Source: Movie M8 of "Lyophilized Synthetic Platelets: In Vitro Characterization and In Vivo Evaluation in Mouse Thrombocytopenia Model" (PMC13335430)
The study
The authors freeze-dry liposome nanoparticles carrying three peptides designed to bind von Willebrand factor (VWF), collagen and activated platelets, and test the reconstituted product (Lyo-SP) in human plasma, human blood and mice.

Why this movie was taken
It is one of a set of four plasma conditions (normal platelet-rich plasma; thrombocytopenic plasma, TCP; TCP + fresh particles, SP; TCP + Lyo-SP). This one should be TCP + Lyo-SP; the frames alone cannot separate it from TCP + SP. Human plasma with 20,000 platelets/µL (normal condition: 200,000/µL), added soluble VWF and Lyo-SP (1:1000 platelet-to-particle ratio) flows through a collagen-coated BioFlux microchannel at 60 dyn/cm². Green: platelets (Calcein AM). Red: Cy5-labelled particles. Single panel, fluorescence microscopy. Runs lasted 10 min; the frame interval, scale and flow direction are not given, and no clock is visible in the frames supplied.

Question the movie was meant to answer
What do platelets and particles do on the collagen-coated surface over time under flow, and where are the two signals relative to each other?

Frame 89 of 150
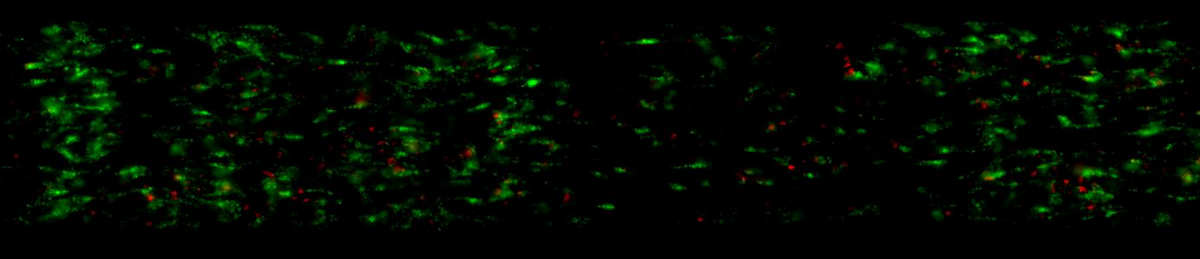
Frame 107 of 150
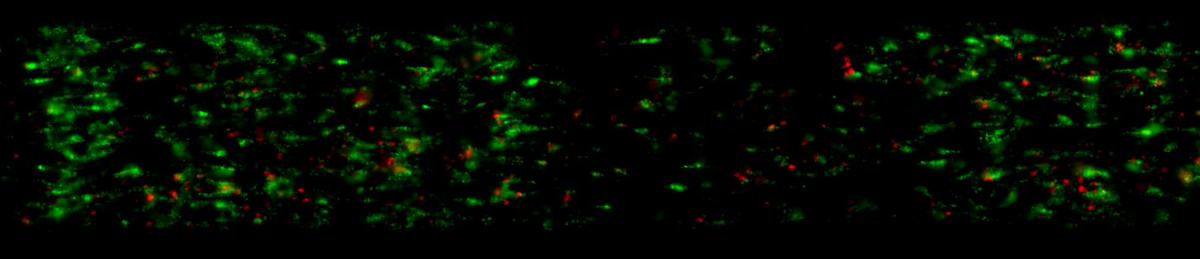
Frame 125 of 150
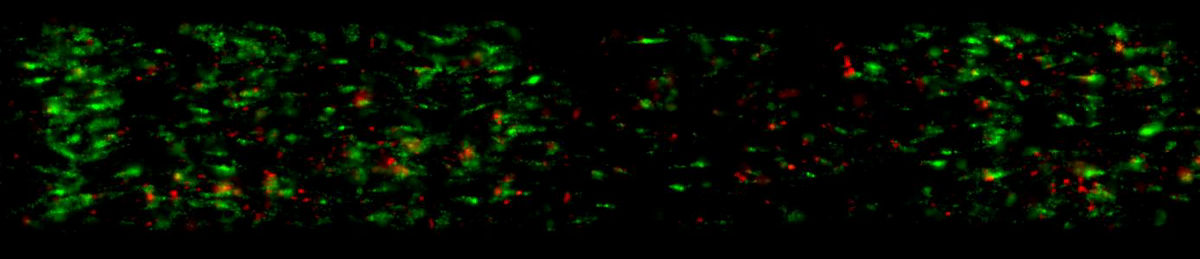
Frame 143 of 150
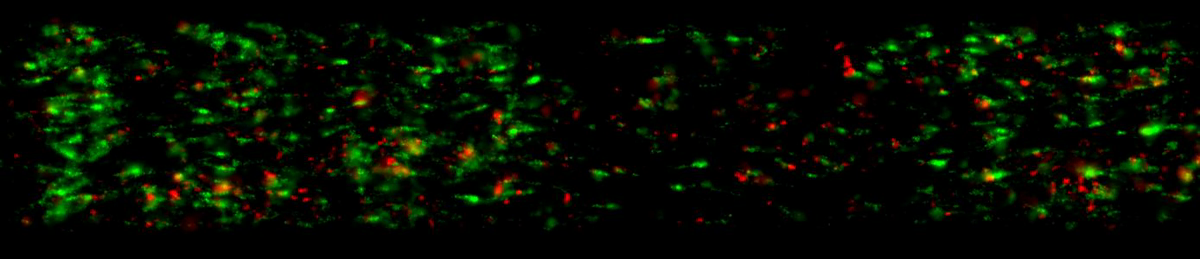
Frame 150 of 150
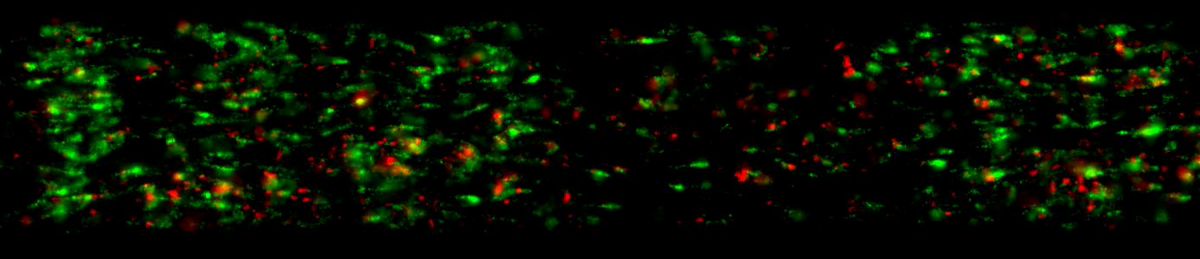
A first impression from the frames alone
Cy5 traces thin lines, one oblique to the channel, as if decorating a fibre. A short line along the channel and an oblique faint streak appear beside the aggregate and keep their positions from about frame 121 to the end. Most other Cy5 is round spots or haze. The oblique streak does not follow flow, which favours particles lining a collagen fibre or an anchored VWF bundle over a flow-stretched strand. It runs roughly parallel to an arm of the V-shaped platelet group below. This could expose the particles' wall ligand directly. The signal is dim and compression may shape it.

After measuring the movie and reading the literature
Particles may line a stretch of collagen fibre
One faint slanted red line of synthetic-platelet particles builds up beside a platelet clump and stays put, probably because particles coat a piece of collagen fibre; the paper's own platelet-free images and movies already show this far more clearly.

What cannot be tested comes first. In M8 neither collagen nor VWF is labelled, no peptide-lacking particles were run, and my tests for chance alignment failed their own positive control. The substrate under the streak is therefore inferred.

The mark itself is real. Beside the dense band, one oblique red streak about 25 px long runs some 50 degrees off the channel axis. It is absent before about frame 85, starts as a lower piece, gains an upper piece by about frame 121 and brightens to the end. It stays in place and almost no green lies under its middle. Of four long thin red components in M8 it is the only one that is both oblique and largely off platelets. Against it: two segments with a dip between them, and a left end on a compression-block edge. The companion flow-parallel line is only about 10 px, and the parallel with the platelet V is loose, about 50 against 30 degrees.

These particles carry collagen- and VWF-binding peptides and the wall is fibrillar collagen, so lining a fibre is expected behaviour. The platelet-free sister movies support it. M4 (Lyo-SP) and M3 (fresh particles) end with red lines, forks and Y shapes; all 7 and all 8 clearly off-axis components there brighten in place. Where collagen is stained, in M2, fibres bend and fork, while VWF forms patches and short downstream dots. Particle-free M6 has no elongated red.

Other results do not help. M7, the other plasma movie with particles, gave one long thin component, on platelets, so the plasma case is not clearly repeated. Most red lines in M3 and M4 lie near the flow axis, and angle statistics do not separate fibres from chance spots.

I put fibre lining at about 60% and chance alignment of separate deposits at about 28%. The claim that the streak exposes the wall ligand directly is not supported: M8 cannot separate the peptides, and the source tests collagen and VWF together.

The source already shows the phenomenon better, in Fig. 3A and Movies M3/M4, and quantifies wall adhesion against BSA, although the passages read do not describe line shapes. Fig. 4, the figure for this experiment, marks no such lines. Earlier liposome papers I opened score adhesion as intensity. What is left is one dim example with platelets present: expected, and weak.

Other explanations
(1) Two or three unrelated deposits in line by chance, joined by compression: about 28%. For: two segments, lower one first, block edge at x = 28, only 1 case in M8. Against: coincidence needed in position and direction; but the chance test failed its control, so this is not excluded. (2) Particles on a faint platelet edge or process: about 9%. For: weak green (5-41) at both ends; the other 3 thin lines in M8 lie on platelets. Against: green about 0-1 mid-axis. (3) Flow-stretched VWF strand: about 2%. Against: about 50 deg off axis, no sway. It could explain the 10-px flow-parallel line, as could one stretched spot. (4) Calcein bleed or pure codec artefact: about 1%. Against: green does not peak on the red ridge; particle-free M6 has 0 elongated red components.

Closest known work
PMC13335430 (opened, the source) is nearest: Fig. 3A and Movies M3/M4 show the same particles on fibre-shaped collagen + VWF structures, brighter and platelet-free. Left as new: one dim example with plasma and platelets present. PMC5814434 (opened, passages): SynthoPlate with the same three peptide types adheres to collagen + VWF coverslips, scored as averaged fluorescence; shaken, no flow channel, no line shapes in passages read. PMC8618675 (opened, passages): collagen-targeted liposomes on collagen IV under flow at 5-115 dyn/cm2, scored as intensity; proposes lipoplex aggregation at protein fibrils in static tests at high ligand; no platelets mentioned. PMC6696590 (opened, passages): VWF-A1 nanoparticles on collagen or collagen-VWF; regional adhesion, no fibre tracing.

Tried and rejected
Withdrawn: both random-placement tests (uniform, and jittered by 6, 12 or 25 px to keep clustering), because the same rebuild at true spot positions recovers 0 of the 4 thin components. Non-discriminating: angles (M8 elongated red 17 of 39 above 30 deg; M7 13 of 36; random spots about 16 of 24). Also against: off-axis is less frequent in M4 (7 of 39) and M3 (8 of 31) than in M8, so most fibre-bound red there follows the flow axis. Off-axis red with mean green below 15: 7 of 17 in M8; the M7 count of 0 of 13 is not interpretable because its green background is about 31. Rejected: Calcein bleed; drift; V-arm parallelism. A three-dot line at x 105-128 lies on platelets and is not the described site.

